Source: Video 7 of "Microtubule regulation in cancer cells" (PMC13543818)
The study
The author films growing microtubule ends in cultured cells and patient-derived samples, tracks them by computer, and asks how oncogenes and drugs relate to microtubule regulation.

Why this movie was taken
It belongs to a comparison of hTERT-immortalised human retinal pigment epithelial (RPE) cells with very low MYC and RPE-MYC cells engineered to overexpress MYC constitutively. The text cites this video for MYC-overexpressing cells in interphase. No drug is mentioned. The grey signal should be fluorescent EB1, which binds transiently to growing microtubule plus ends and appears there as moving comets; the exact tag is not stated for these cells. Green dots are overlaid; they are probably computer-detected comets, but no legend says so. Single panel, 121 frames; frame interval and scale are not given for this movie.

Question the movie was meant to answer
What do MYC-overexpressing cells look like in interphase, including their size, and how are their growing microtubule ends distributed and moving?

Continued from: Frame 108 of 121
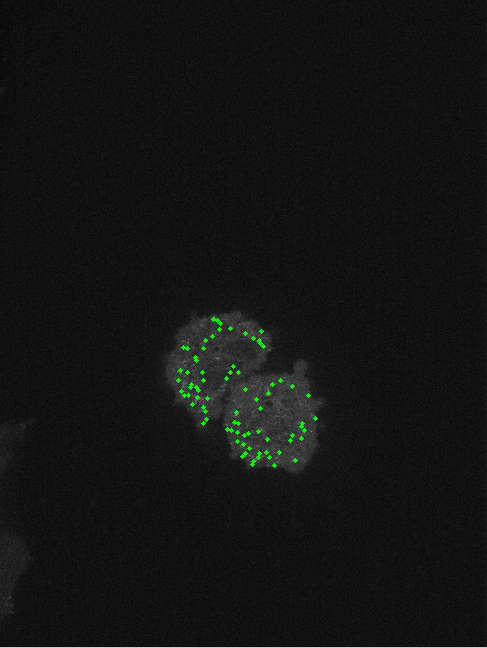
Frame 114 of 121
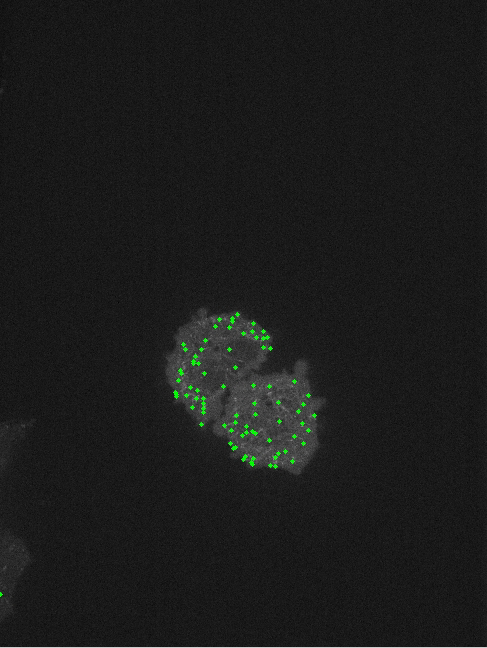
The cortex yields again in both cells, ending the recent quiet phase. At the upper cell's top, a small bleb pushes out from frame 112, beside the nearly resorbed outer-shoulder one, and keeps filling. Low on the lower cell's partner-facing margin, a broader bulge bursts out at frame 113 and is rounded at frame 114. Neither contains detections, so local release of cytosol pressure remains the likeliest cause.

Growing ends reach the edge elsewhere. A pair of detections settles on the upper cell's outer flank from about frame 110 and barely moves, as cortex-stalled ends might, although immobile specks are possible. A short row lines the top margin around frames 112–113, then loosens. From frame 112 one detection holds its place at the border of the upper EB1-poor area, perhaps on a microtubule passing over a nucleus.

In the lower cell, the basal partner-facing group loosens while detections spread through the middle, so that concentration was temporary. The final brightening may add some detections.

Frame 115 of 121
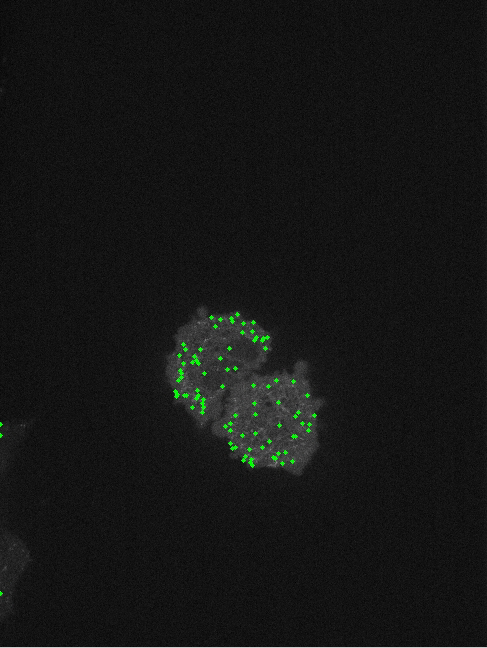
Microtubule ends turn over in both cell bodies during this single step, while the two youngest blebs fill slightly further: the one at the upper cell's top visibly, the lower cell's partner-facing bulge only a little. The older blebs neither fill nor retract.

In the upper cell, two more detections appear between the two EB1-poor areas, as if microtubules occupy the cytoplasm separating probable nuclei or nuclear lobes. The detection at the upper area's border stays put, as does the outer-flank pair, now joined by a third just beside it. That stability fits ends stalled at the cortex or fixed specks better than steady growth. The lone detection at the lower protrusion's margin is lost, so its entry there was brief or only intermittently detected.

In the lower cell, a small cluster in the partner-facing half of its middle thins. Two basal detections also vanish, yet a bright EB1 streak remains exactly there, so this loss is a missed comet rather than arrested growth. One detection holds at the neck of the partner-facing bulge without entering it.

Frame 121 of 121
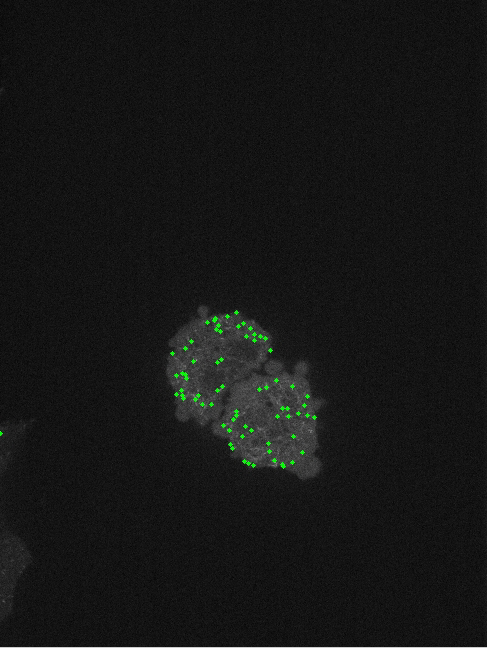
Cortical blebbing flares up again as the movie ends, probably because contractile pressure escapes through several weak patches almost together. At the lower cell's base, a small knob enlarges steadily from about frame 117 and broadens into a large, round bleb. Beside the young top bleb, facing the upper cell, another emerges around frame 118 and rounds up. The upper cell then bulges quickly on its lower outer flank in the last two frames. All contain diffuse EB1 without detections, again favouring cytosol inflow.

Microtubules keep growing in both cell bodies. A pair of detections between the upper cell's EB1-poor areas barely moves over frames 118–121, suggesting paused or slow ends. Detections thin in the lower cell, but unmarked EB1 streaks persist, including near the new basal bleb, so growth has not stopped.

Throughout, these two compact interphase cells combine a bleb-prone cortex with microtubule turnover mostly confined to the cell body. Whether MYC causes this, or how size and growth speed compare, needs control cells, scale and tracks.

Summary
Two MYC-overexpressing RPE cells, pressed together, keep renewing their microtubules while their cortex blebs. EB1 binds the newly added, GTP-like lattice at growing ends, so turnover appears as shifting comets and detections, present from frame 1 to frame 121. No spindle forms. Probable nuclei in the upper cell remain poor in detections, which surround them.

Blebs swell fast and are taken back slowly. Most fill within about three to ten frames: the upper cell's top by frame 8, its outer flank from frame 22 to about 40, its lower protrusion at frames 55–59, the lower cell's free side at frames 68–71 and its top at frames 95–97, and several together at frames 112–121. Contractile pressure probably drives cytosol through weak patches of cortex: blebs fill with diffuse EB1 but almost never hold detections. Loss takes tens of frames. The flank bleb recedes almost continuously from about frame 50 until nearly gone by frame 111, probably as actomyosin rebuilds beneath it; in other cells blebs grow quickly and retract over one to two minutes (PMC4632591). The lower cell's thin process, clear at frames 40–60, fades in place from about frame 62 and is undetectable by about frame 88; it thinned, emptied or left focus, but was not seen to retract.

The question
The movie answers partly. These interphase cells are compact, rounded and blebbing (frames 1, 40, 121), and the two bodies are nearly equal in size, but the neighbours at the field's edge look more angular and mostly unblebbed, so this pair may not be typical. Size relative to low-MYC RPE cells cannot be judged without a scale and controls. Growing ends are distributed throughout the cell bodies, densest in a band a little inside the margin and around probable nuclei, sparse at the very edge and scarce in blebs. About half the detections stay within one hundredth of a cell width from one frame to the next, far more persistence than chance, so most mark real structures; some hold one place for over 20 frames and may be paused ends or specks. Among those that travel, outward runs outnumber inward ones about three or four to one, with many sideways, fitting growth toward the periphery. Fewer detections are present late, mainly in the upper cell, though weaker comet contrast could cause that. Growth speed stays unresolved: no interval or scale is given, and dozens of bright EB1 spots per frame go unmarked.

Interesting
First, diffuse EB1 enters blebs while detections stop at their necks (frames 40, 121). Residual cortex may block microtubules, or blebs may be too short-lived for ends to enter; the lower protrusion takes in a few fixed detections only some 35–45 frames after it swelled (frames 91–114). I am fairly confident of the pattern, though thin blebs could hide comets. Volumetric imaging of EB1, tubulin and actin would test this.

Second, blebbing continues alongside microtubule growth throughout. It could reflect recent division, weak adhesion, light stress or early apoptosis; a MYC effect is only a guess. Filming from mitosis, varying light dose, adding a caspase reporter, inhibiting myosin and comparing low-MYC cells would separate these.

Third, the lower cell turns a rounded bulge into a stalk with a swollen tip (frames 30–40). It may be a membrane tether or an actin-supported extension; without visible comets, pushing by growing microtubules looks less likely. Confidence is low for mechanism. Membrane, actin and tubulin labels with focus stacks would show its contents and fate.

